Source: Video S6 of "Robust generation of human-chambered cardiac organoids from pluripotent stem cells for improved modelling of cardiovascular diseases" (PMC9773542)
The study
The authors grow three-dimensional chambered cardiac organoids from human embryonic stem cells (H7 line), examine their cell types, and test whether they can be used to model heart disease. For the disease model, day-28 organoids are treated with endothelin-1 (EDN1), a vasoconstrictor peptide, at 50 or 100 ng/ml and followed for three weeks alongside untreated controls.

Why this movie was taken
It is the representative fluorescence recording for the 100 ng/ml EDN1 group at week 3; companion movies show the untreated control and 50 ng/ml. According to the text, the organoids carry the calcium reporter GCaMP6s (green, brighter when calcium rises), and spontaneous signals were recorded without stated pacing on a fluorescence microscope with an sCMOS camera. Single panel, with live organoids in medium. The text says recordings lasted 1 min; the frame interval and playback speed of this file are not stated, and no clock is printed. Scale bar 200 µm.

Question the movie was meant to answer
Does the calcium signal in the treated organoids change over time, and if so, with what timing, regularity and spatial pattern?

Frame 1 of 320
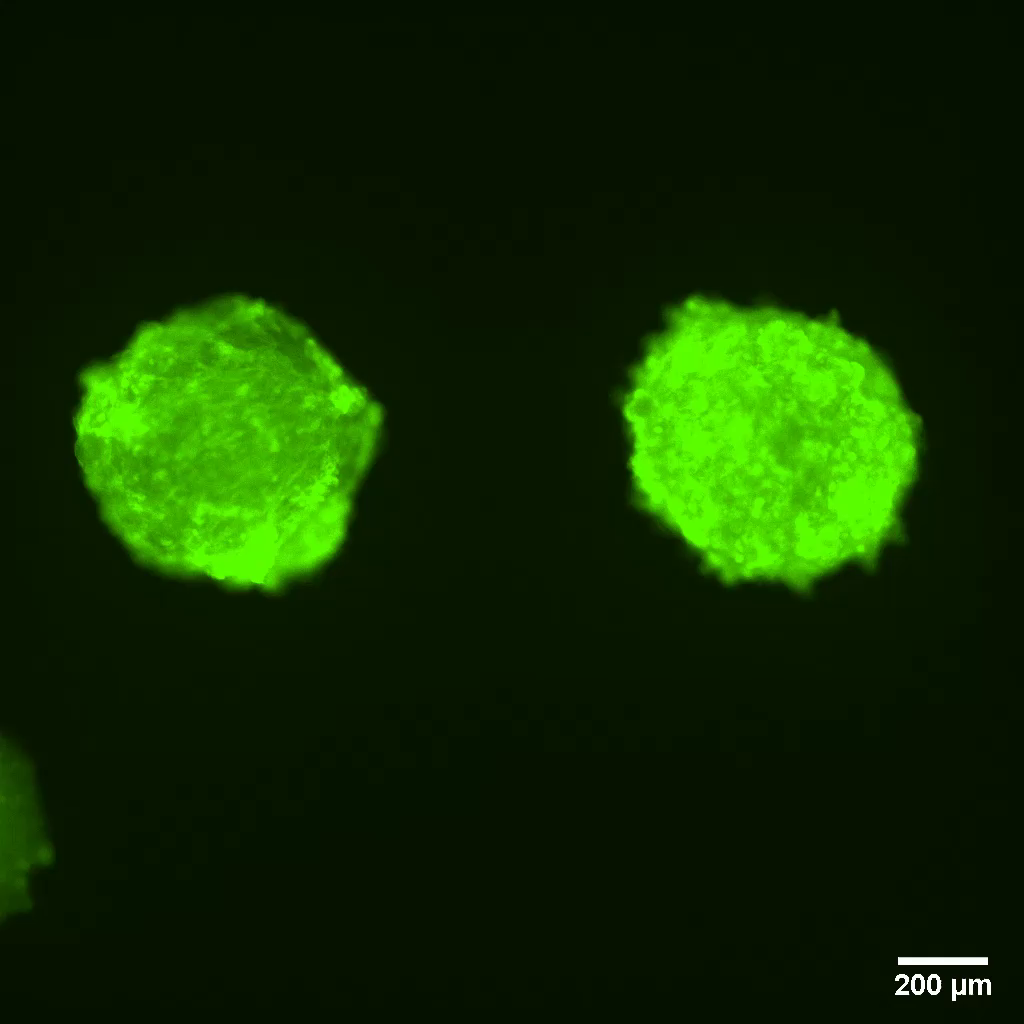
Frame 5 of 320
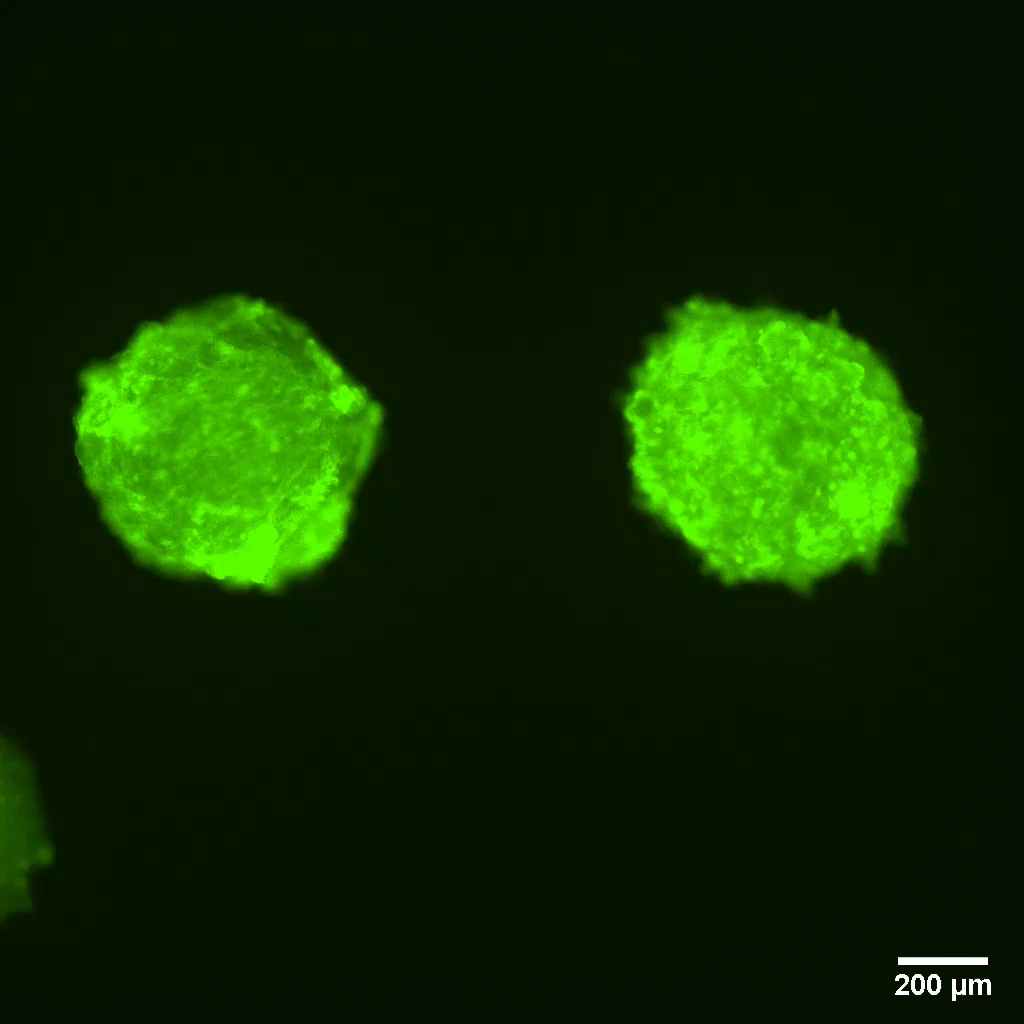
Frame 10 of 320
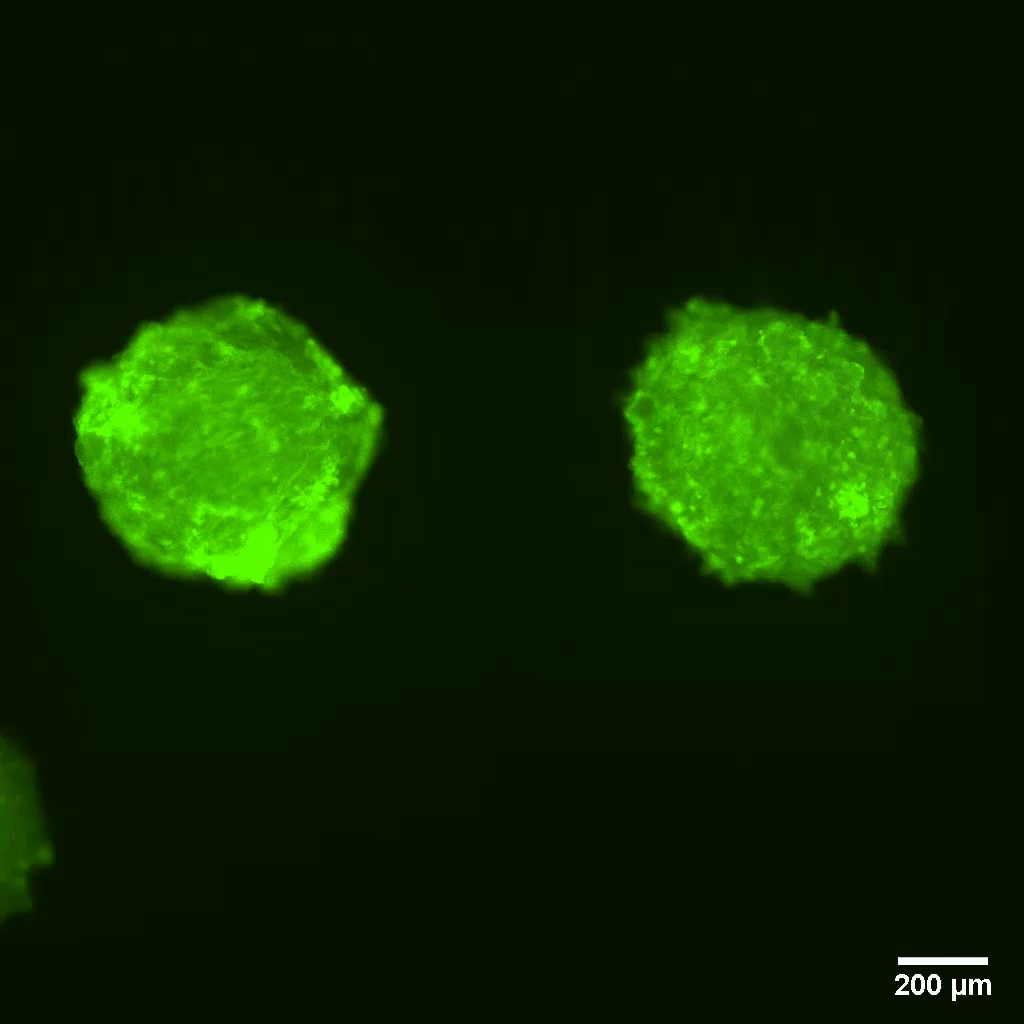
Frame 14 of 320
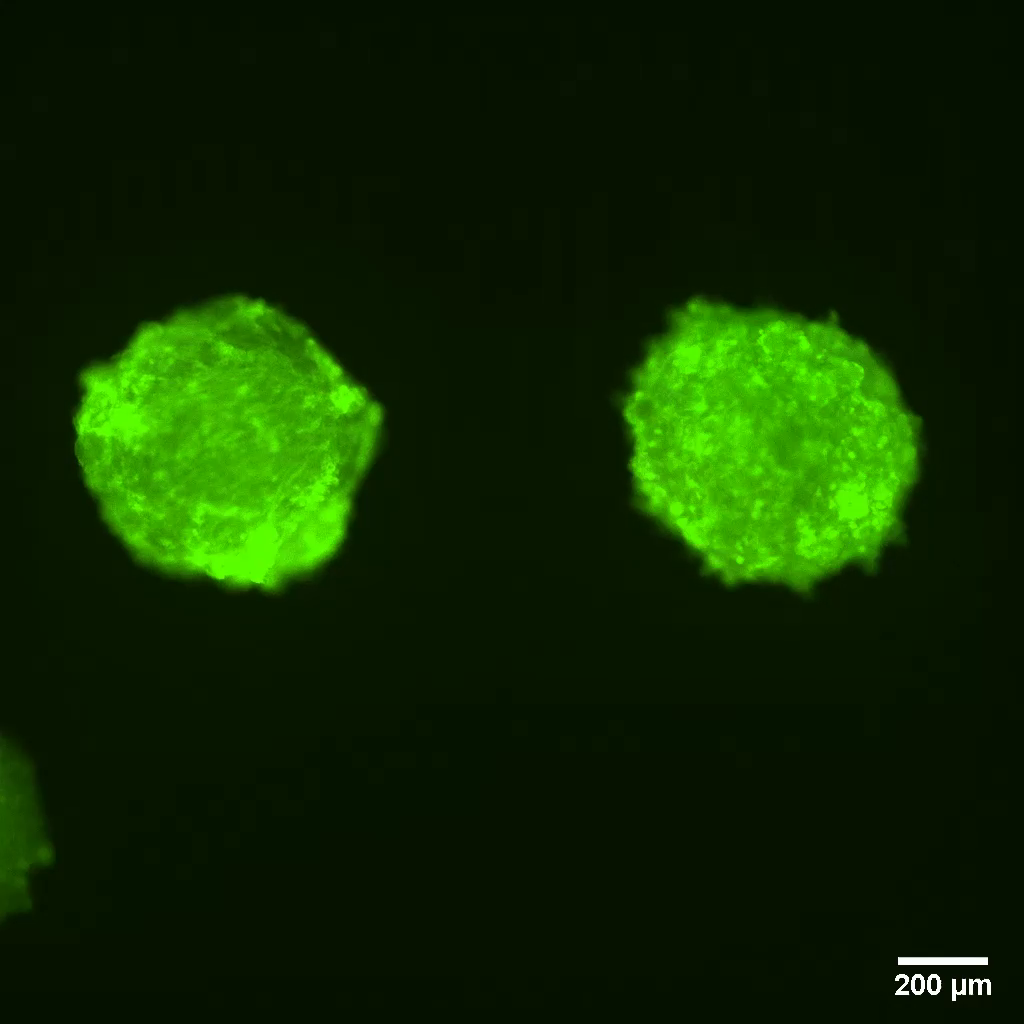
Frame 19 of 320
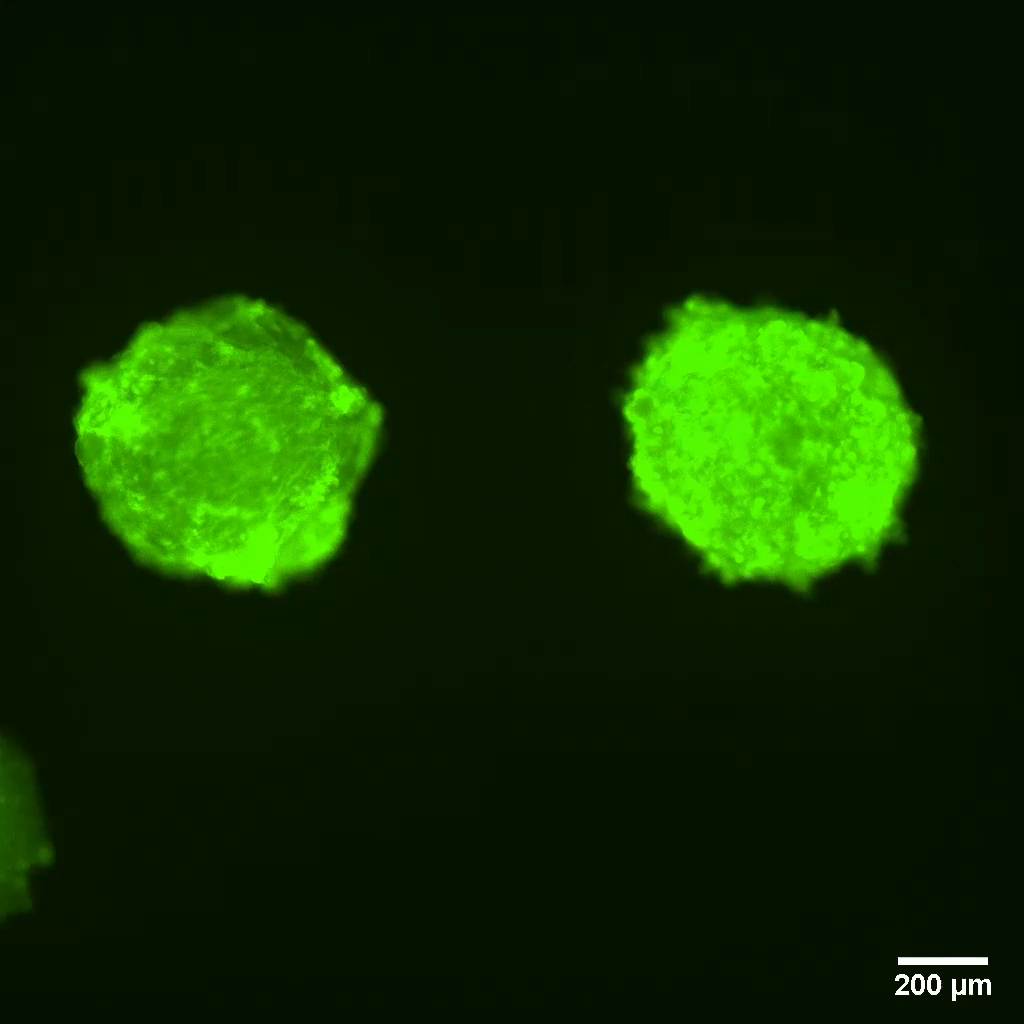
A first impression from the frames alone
The left organoid holds a high GCaMP6s level with a fast, approximately 3% ripple beside a slow neighbour with large swings. The notes' measurements give 69 shallow cycles in the left organoid (about 4.64 frames each) against 18 large ones in the right (about 17.75 frames each). The contact sheets show the left almost unchanged while the right swings strongly. Both had the same EDN1 dose and share the same medium. A high plateau with a small ripple could be incomplete calcium clearance at a fast rate, a tachycardia-like or re-entrant state, a small reporting cardiomyocyte fraction over a static bright background, or small transients. Slow reporter decay flattens fast beats, but the notes estimate that it does not explain the whole difference. The contrast is seen; its cause is inferred.

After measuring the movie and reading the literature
Steady-looking heart organoid has a fast hidden rhythm
One of two endothelin-treated heart organoids filmed side by side looks almost steady but carries a faint, regular calcium rhythm nearly four times faster than its neighbour's, probably about 200 beats a minute; why it is so faint, and whether the drug caused it, cannot be told from this film.

Tests that failed or could not be run come first. No pacing, voltage or calibrated calcium exists, so cause is untested. A model meant to separate slow-sensor filtering from smaller transients missed other organoids by up to about 3.6-fold, so smaller transients are possible, not shown. Tissue shifts at the beat do not have the timing expected of contraction, so they are not counted as independent proof.

What stands is the rhythm. In 1 of 2 organoids in this movie, and 1 of 7 in the three calcium movies, GCaMP6s rises and falls 69 times in 320 frames by about 3%. The right organoid, same dish and dose, cycles every 17.75 frames with a ten-fold larger swing. The ripple is absent from the right organoid, the third organoid and the background. The total light changes as much as the masked signal while the area changes by under 0.1%, so it is not motion over static fluorescence.

The movie has no clock. The control trace in Fig. 6B matches one control-movie organoid peak for peak, giving about 64 ms per frame: about 200 beats a minute for the left and 53 for the right. Against this, four movie organoids then beat slower than every dot of their group in Fig. 6E, and brightfield intervals in Fig. 5D are five-fold longer than calcium intervals. The 3.8-fold rate ratio needs no clock.

The small size is expected at least in part. GCaMP6s decays with half-times of 0.35-0.77 s, longer than the inferred beat. The right organoid's waveform repeated at the fast rate would lose more than two thirds of its swing. The average brightness equals the slow neighbour's, so a calcium overload is not shown; a static bright background or sensor nonlinearity may add.

The face lights within 4.5% of a cycle, while the same map finds gradients in other organoids. That speaks against a large circuit; a focal source is inferred, in the rate range of nodal-like hESC cardiomyocytes. A small hidden circuit remains possible.

The paper reports faster beating after EDN1 in general. Its 100 ng trace is neither organoid, and 0.30 s lies below every plotted 100 ng point. Fast and slow spontaneous states in sister human heart tissues, with re-entry at 2.4-3.9 Hz, are known. What remains new is one near-synchronous fast organoid beside a slow one. EDN1 cannot be named as the cause. Pacing both at one rate would decide most of this.

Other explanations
1. Flicker or codec: excluded by right organoid, third organoid and background. <0.01.
2. Motion artefact over static fluorescence: total light ripples as much as the mask, strain 0.07% (35); out-of-focus motion not fully excluded. 0.03.
3. Macro-re-entry. For: 2.4-3.9 Hz re-entry in human iPSC rings (21). Against: phase spread 4.5% of a cycle (24); a 0.30 s loop round a ~0.7 mm sphere (~2.2 mm) needs ~0.7 cm/s, below that paper's ~2 cm/s. Micro-re-entry, or blur hiding phase, remains. 0.15.
4. Small active fraction over static non-myocyte reporter light. For: relative half-amplitude ranges 0.8-3.2% (5-95%). Against: 98.7% of bins oscillate (31), though scattered light can spread signal. As main cause 0.25.
5. Incomplete clearance or sensor near its ceiling. For: fast rate, high-affinity sensor. Against: mean equals slow neighbour's and lies below its peak, in uncalibrated grey levels. 0.2 as contributor.
6. Alias of a faster rhythm: next alias >12 Hz on the inferred clock; waveform asymmetry has the same sign as the slow organoids (24). <0.03.
7. Slower clock (320 frames = the stated 1 min): left ~0.87 s, 69 bpm, ordinary. Against: Fig. 6B match. For: Fig. 5D beats (~2.6 s) are about five-fold longer than Fig. 6E (~0.5 s) at 100 ng, week 3 (10, 26), and the 6E mismatch above. 0.15. The 3.82-fold rate ratio does not depend on the clock.

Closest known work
Nearest: PMC7070090 (opened): human iPSC cardiac rings sit at 0.21 Hz without, or 2.4-3.9 Hz with, re-entrant waves. Same: fast and slow spontaneous states in sister tissues, similar fast rate. Differs: ring with visible circulating wave, no EDN1; no phase wrap here.
PMC9773542 (source, opened): general claim of faster beats after EDN1; not this organoid.
PMC7368005 (opened, 33): nodal-like hESC cardiomyocytes 256+/-55/min, working-type 100+/-5. Same: rate range of a plausible focal source. Differs: single patched cells.
PMC5138832 (opened, 29): GCaMP6s decay half-times; no heart tissue.
PMC7511828 (abstract opening only, 32): hiPSC cardiomyocytes reported to have a negative force-frequency relation; paced monolayers.
Left as new: only one near-synchronous fast organoid beside a slow one at the same EDN1 dose. Searches 15-17, 22, 23, 28, 30, 32, 34 found no such report.

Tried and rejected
Flicker, codec, duplicates: rejected. Motion artefact (35): rejected as main source. Rotor map (5, 24): no wrap. Alternans and integer coupling (24): none. My earlier claim that motion independently shows smaller contractions is withdrawn: the strain phase does not look like contraction (35). My earlier claim that transients are about one third to one quarter of the neighbour's is narrowed: the waveform model failed its check on other organoids (35). A check gave no output and was redone in 18 and 24. Brightfield movies as a clock (25): separate recordings, not used.

